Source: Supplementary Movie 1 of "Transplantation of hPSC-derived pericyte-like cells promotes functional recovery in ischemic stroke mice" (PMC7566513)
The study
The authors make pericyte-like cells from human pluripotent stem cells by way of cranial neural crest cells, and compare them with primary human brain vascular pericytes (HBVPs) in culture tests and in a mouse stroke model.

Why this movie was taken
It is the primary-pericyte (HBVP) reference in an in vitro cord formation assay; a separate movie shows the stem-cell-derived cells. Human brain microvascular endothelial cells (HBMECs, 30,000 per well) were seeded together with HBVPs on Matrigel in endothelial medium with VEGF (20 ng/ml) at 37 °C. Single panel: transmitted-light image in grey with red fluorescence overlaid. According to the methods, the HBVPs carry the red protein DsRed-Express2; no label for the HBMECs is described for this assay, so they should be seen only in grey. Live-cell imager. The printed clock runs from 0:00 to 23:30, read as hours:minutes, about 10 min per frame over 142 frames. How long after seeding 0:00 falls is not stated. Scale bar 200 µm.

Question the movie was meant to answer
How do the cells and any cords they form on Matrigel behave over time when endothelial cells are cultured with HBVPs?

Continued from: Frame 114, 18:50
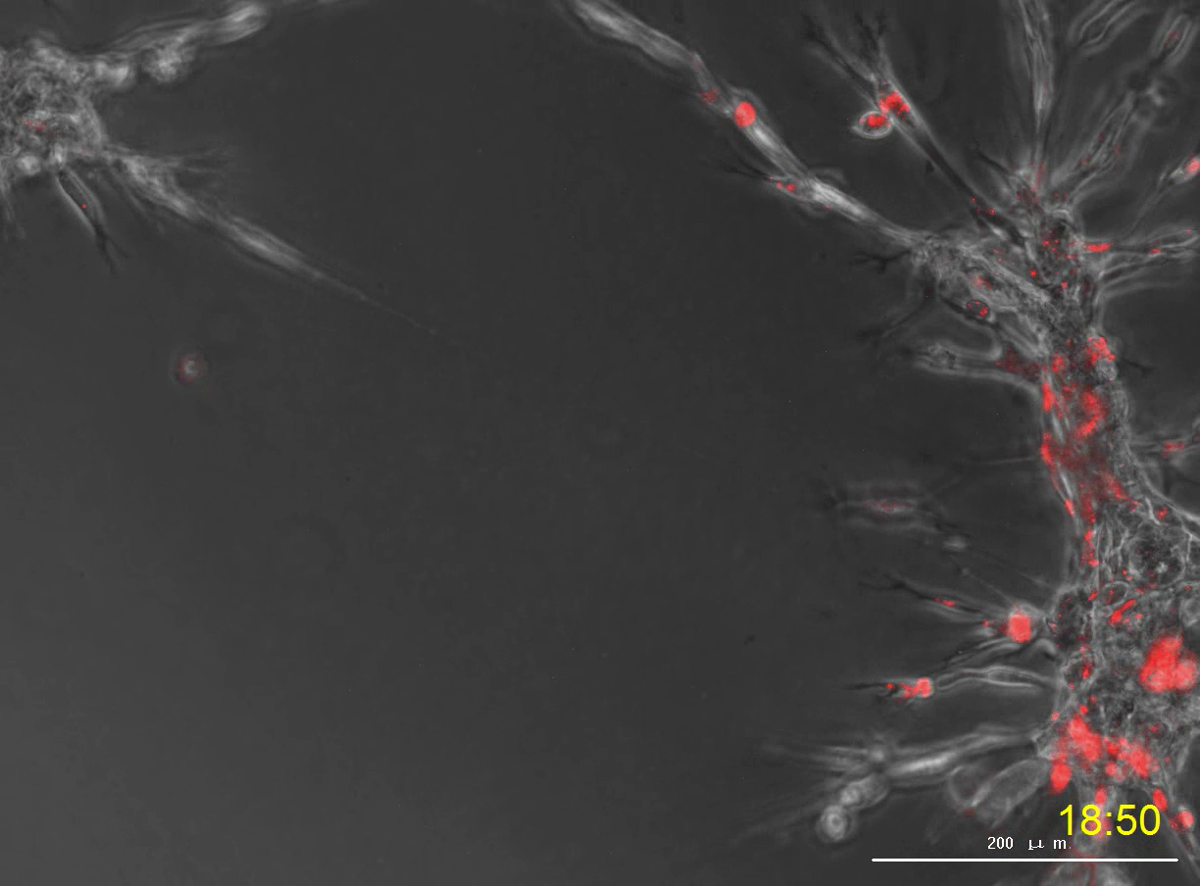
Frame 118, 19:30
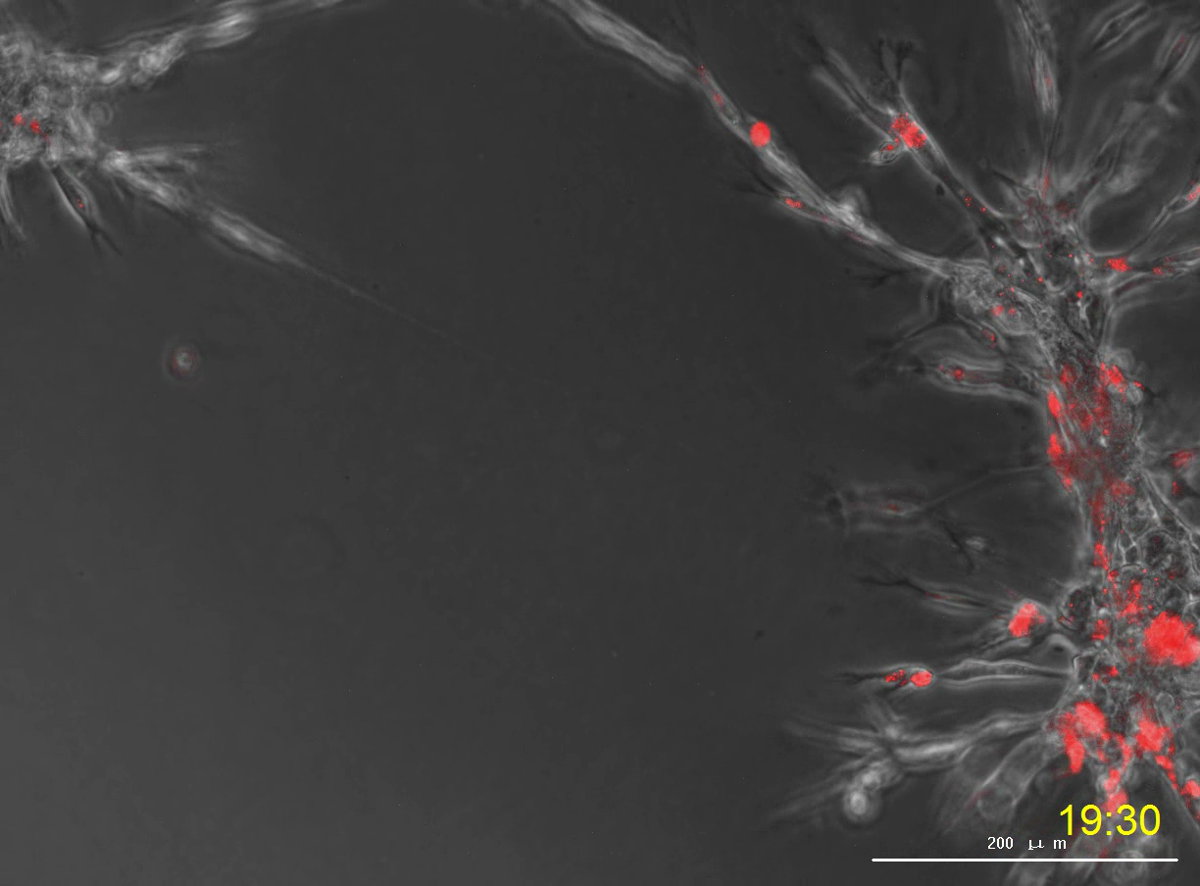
The cells keep shortening the column, now mainly from its upper end, while pericytes beside it hold their ground. The upper junction and its side branches shift roughly 15-25 µm inward and down the column. The lower node rises about 10 µm and the large DsRed-positive body about 16 µm, again slightly faster than its surroundings, as expected if HBVPs are also aggregating.

On the side branch just below that junction, a DsRed spot appears about 40 µm farther out between 19:10 and 19:20. The branch's outline already reached that far at 18:50, so granules are probably moving through, or coming into focus in, an extended process; a newly advancing HBVP is less likely.

The second side HBVP stays nearly in place as the cord retreats, its DsRed compacting and then spreading back toward its tips. The third keeps its position too, with a long process joining it to the column, so it is probably anchored at both ends.

The paired DsRed bodies on the upper branch largely coalesce by 19:30, weakening the case for division. The left tail does not measurably shorten.

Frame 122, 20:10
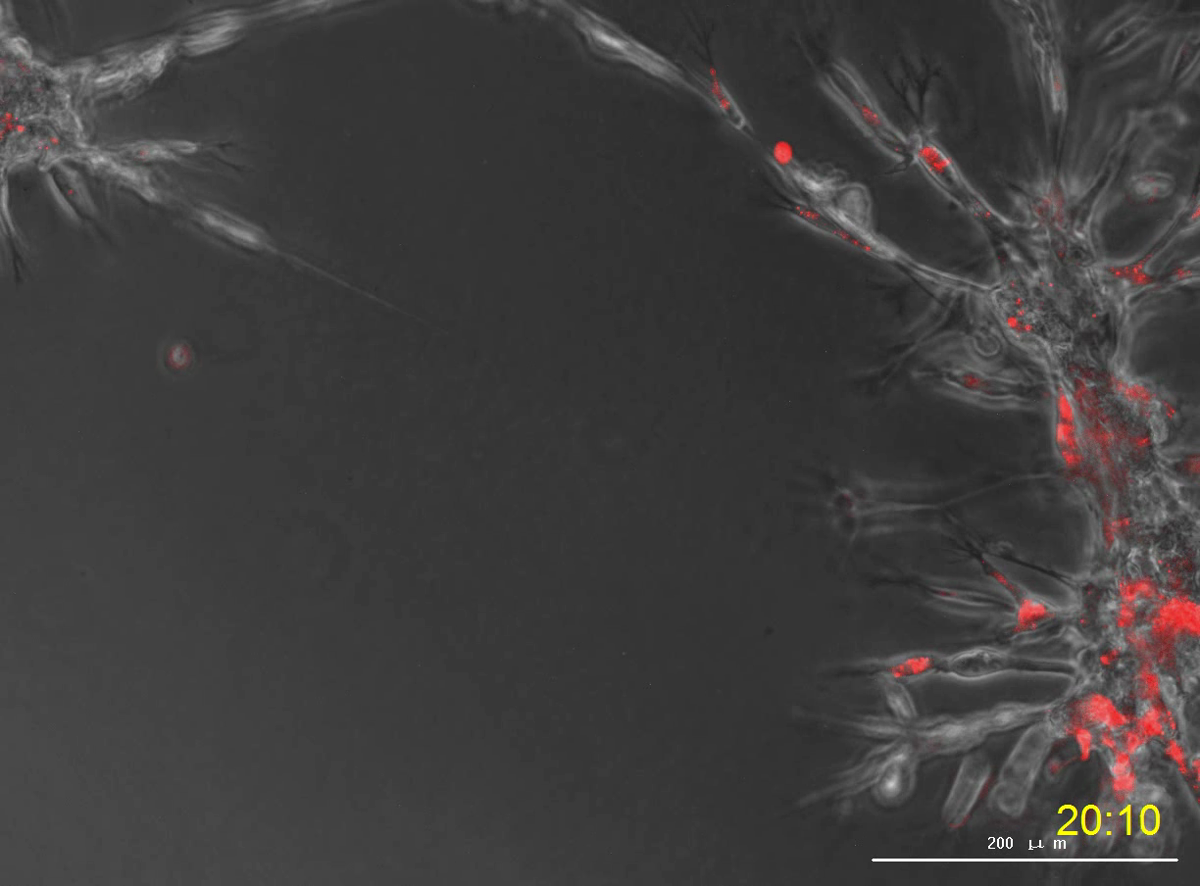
The cells keep compacting the column, and this appears to load the upper cord, the remaining visible link to the left node. Just above its round DsRed-positive body, the cord narrows from a broad strand to a thin connection; that body shifts about 20 µm toward the column, and cells below it bulge into rounded lobes. Contraction is probably drawing cell bodies out of this segment, leaving a new weak point. A spiky HBVP remains on the other side.

The first side HBVP changes from compact to wedge-shaped and carries DsRed granules into a process toward a branched contact above, suggesting respreading, although focus may have revealed a process already there. The second HBVP's DsRed merges into one body, while an unlabelled swelling condenses in its stalk, possibly an endothelial cell or the HBVP's own cell body. A blunt, unlabelled branch grows toward it from below.

The left thread's visible end recedes, consistent with resumed retraction or focus loss. The isolated HBVP stays round.

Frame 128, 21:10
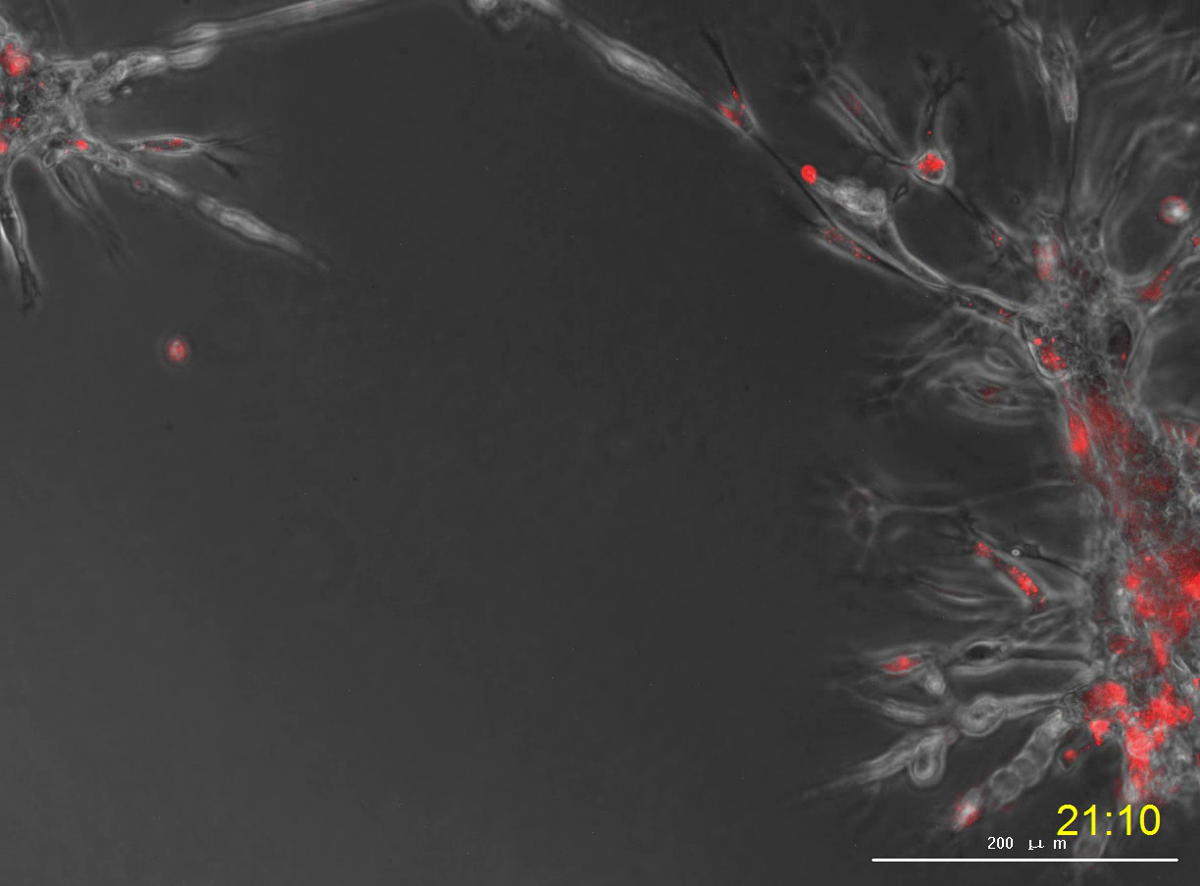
The cells keep pulling toward the column, and HBVPs beside it answer by changing shape and grip. The first side HBVP, a wedge at the cord at 20:10, empties its base and shifts about 20 µm outward into its process, becoming a slender body by 21:00. Moving against the column's drift, it is probably crawling toward its branched contact. On the upper branch, an HBVP instead rounds at a branch point as the strand below thins, perhaps losing adhesion under tension.

The upper cord's weak point lengthens. The round DsRed body and neighbouring lobed cells shift about 20 µm toward the column and peel off the taut strand, opening a gap, but that strand remains continuous.

The left thread shortens progressively by about 55 µm while its spindle extends slightly outward, so the cell is probably taking up its own process, supporting true retraction over focus loss.

Near the lower node, a blunt unlabelled finger becomes a row of rounded lobes, probably crowded or detaching cells. The isolated HBVP stays round.

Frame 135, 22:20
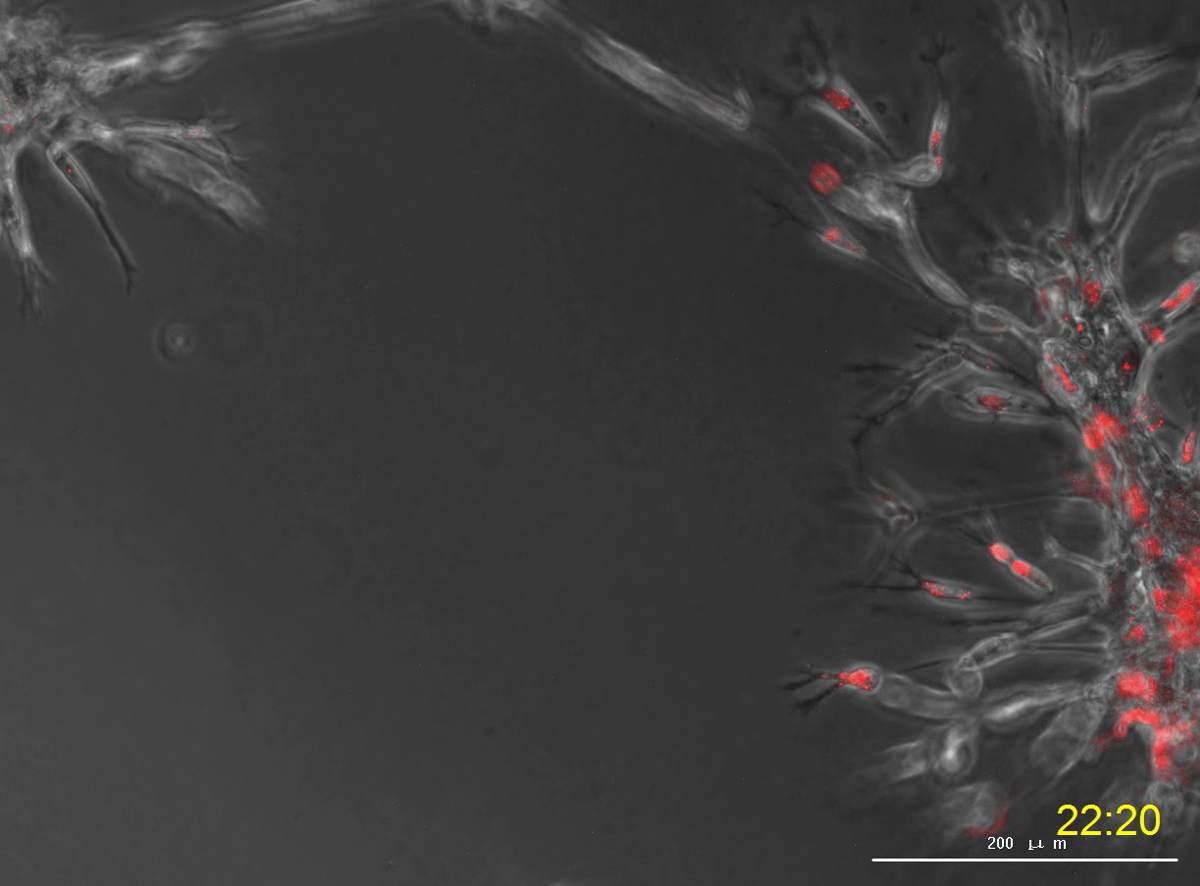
The pericyte-bearing column keeps contracting while HBVPs at its edge advance outward against that pull. The second side HBVP moves roughly 30 µm into the gap, mostly after 21:40, while the column edge draws the other way. An unlabelled, lobed branch now joins it to the column, so it may be leading a small sprout of endothelial cells, though the branch could be partly its own body.

Adhesion is changing in neighbouring cells too. The first side HBVP stays put as its granules gather into two bright bodies; division is possible but unproven. The upper-branch HBVP, rounded at 21:10, sends DsRed outward along its process, so its loss of spreading was reversible. The lobed finger near the lower node shortens, leaving its DsRed-positive tip cell separate.

The left spindle reverses its slight extension and draws about 40 µm toward its node. The upper cord ends bluntly at 22:20, with its thin strand barely traceable, but a focus shift coincides, so rupture is unproven. That shift probably also hides the isolated HBVP's DsRed.

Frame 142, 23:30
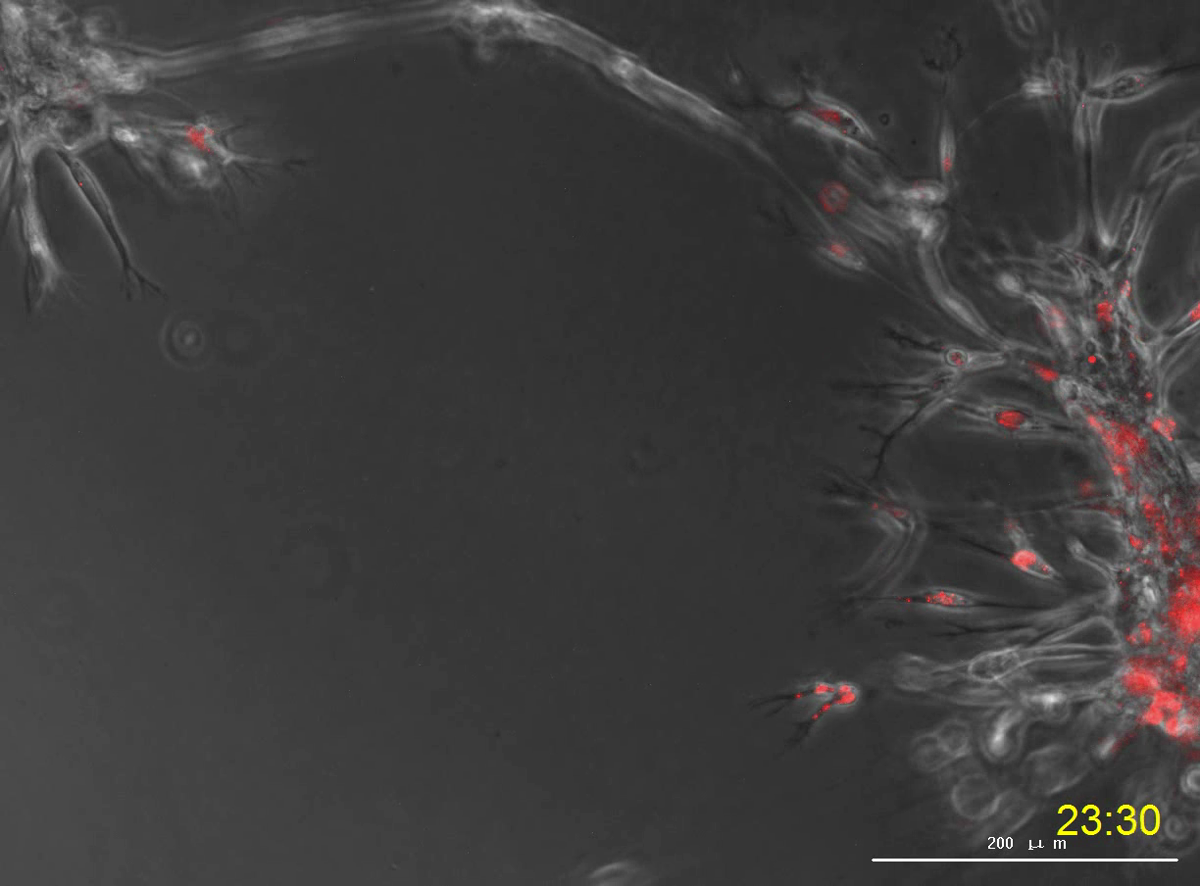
The contracting network keeps its last visible long link, while HBVPs beside the column continue to grip matrix. A continuous thin strand joins the upper cord to the DsRed-positive cells when focus returns at 22:50, and a taper still does by 23:30, so its blunt end at 22:20 did not mean rupture.

The second side HBVP separates from the lobed, unlabelled branch from about 22:30. It moves roughly 10-15 µm outward, with granules entering its forked processes, while the branch draws back. It is therefore not leading a stable sprout; matrix grip probably outlasted cell-cell adhesion. The first HBVP's two bodies coalesce into one, arguing against division.

The left spindle retracts and rounds at its node. DsRed beside it lies in a separate, branched protrusion that was already extended, so a neighbouring HBVP keeps its hold on the matrix while the spindle draws in; this DsRed does not identify the spindle's own cells. Cells below the column round up further, but death is unproven.

The early mesh ends as a dense, HBVP-rich column with few links. Without an endothelial-only comparison, this movie cannot show whether pericytes stabilised or hastened that collapse.

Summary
Endothelial cells and HBVPs behave as one contractile network on soft gel. Actomyosin tension, passed through cell junctions and matrix, probably straightens cords and merges neighbours, while individual cells crawl, anchor or detach; in an epithelial cancer line on Matrigel, inhibiting non-muscle myosin II slows the opening of cell-free areas (PMC6834294). At 0:00 cords and nodes already surround cell-free spaces. New links form by 2:00, but from 2:00 to 7:40 parallel strands zip together and loops close, leaving fewer, tauter cords. HBVPs stay mostly in nodes and cords and also move independently: one isolated cell joins a cord between 8:20 and 9:30. From 11:30 the junctions draw apart and the long left cord thins to a fine strand, still continuous at 16:30. It drops from view at 16:40 with a change of focus, so when it parts is not shown. From 16:30 the right-hand column shortens and thickens, gathering HBVPs, while other HBVPs hold or advance into the gel beside it. By 23:30 a dense, DsRed-rich column and a left node remain, joined by one long upper cord. No lumen is demonstrated.

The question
The movie answers this partly. It clearly shows that cords form links early but do not persist as an open network: they merge, thin and gather into aggregates (compare 0:00, 7:40, 15:40 and 23:30). HBVPs remain associated with cords throughout, although some grip matrix at their edges (18:50, 23:30). Initial assembly is missed, because cords already exist at 0:00 and the time since seeding is unknown. Cells also leave this single field, so the loss of mesh here may not represent the well. Without endothelial cells alone, the movie cannot show whether HBVPs stabilise cords or hasten their contraction. The companion movie of stem-cell-derived cells still has several cords at 23:30, but its field has about twice the cell-covered area at 2:00, so the two are not a matched comparison.

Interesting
1. Side HBVPs resist traction. Branched tips stay put as the column retreats (14:40-18:50), and one HBVP advances, then parts from its unlabelled branch (21:10-23:30). Matrix grip may outcompete endothelial contact. Confidence is moderate; test with gel-embedded beads, integrin blockade and labelled endothelium.

2. HBVPs may sort into the column's core. DsRed concentrates there while many peripheral lobes are unlabelled (18:50, 23:30). This is not a general rule: in spheroids that also contain astrocytes, HBVPs share the surface with brain endothelium and astrocytes fill the core (PMC5467173). Confidence is low, since DsRed is granular and the column leaves the field; test with two-colour confocal imaging and cadherin perturbation.

3. Rounding does not always mean loss of viability. One round HBVP joins a cord (8:20-9:30), whereas another stays round to the end, its DsRed fading and returning with focus (22:20, 22:50). Local PDGF-BB or gel tension could trigger recruitment. Confidence is high for the behaviour, low for the cause; test with PDGFRβ inhibition, myosin inhibition and a viability dye.

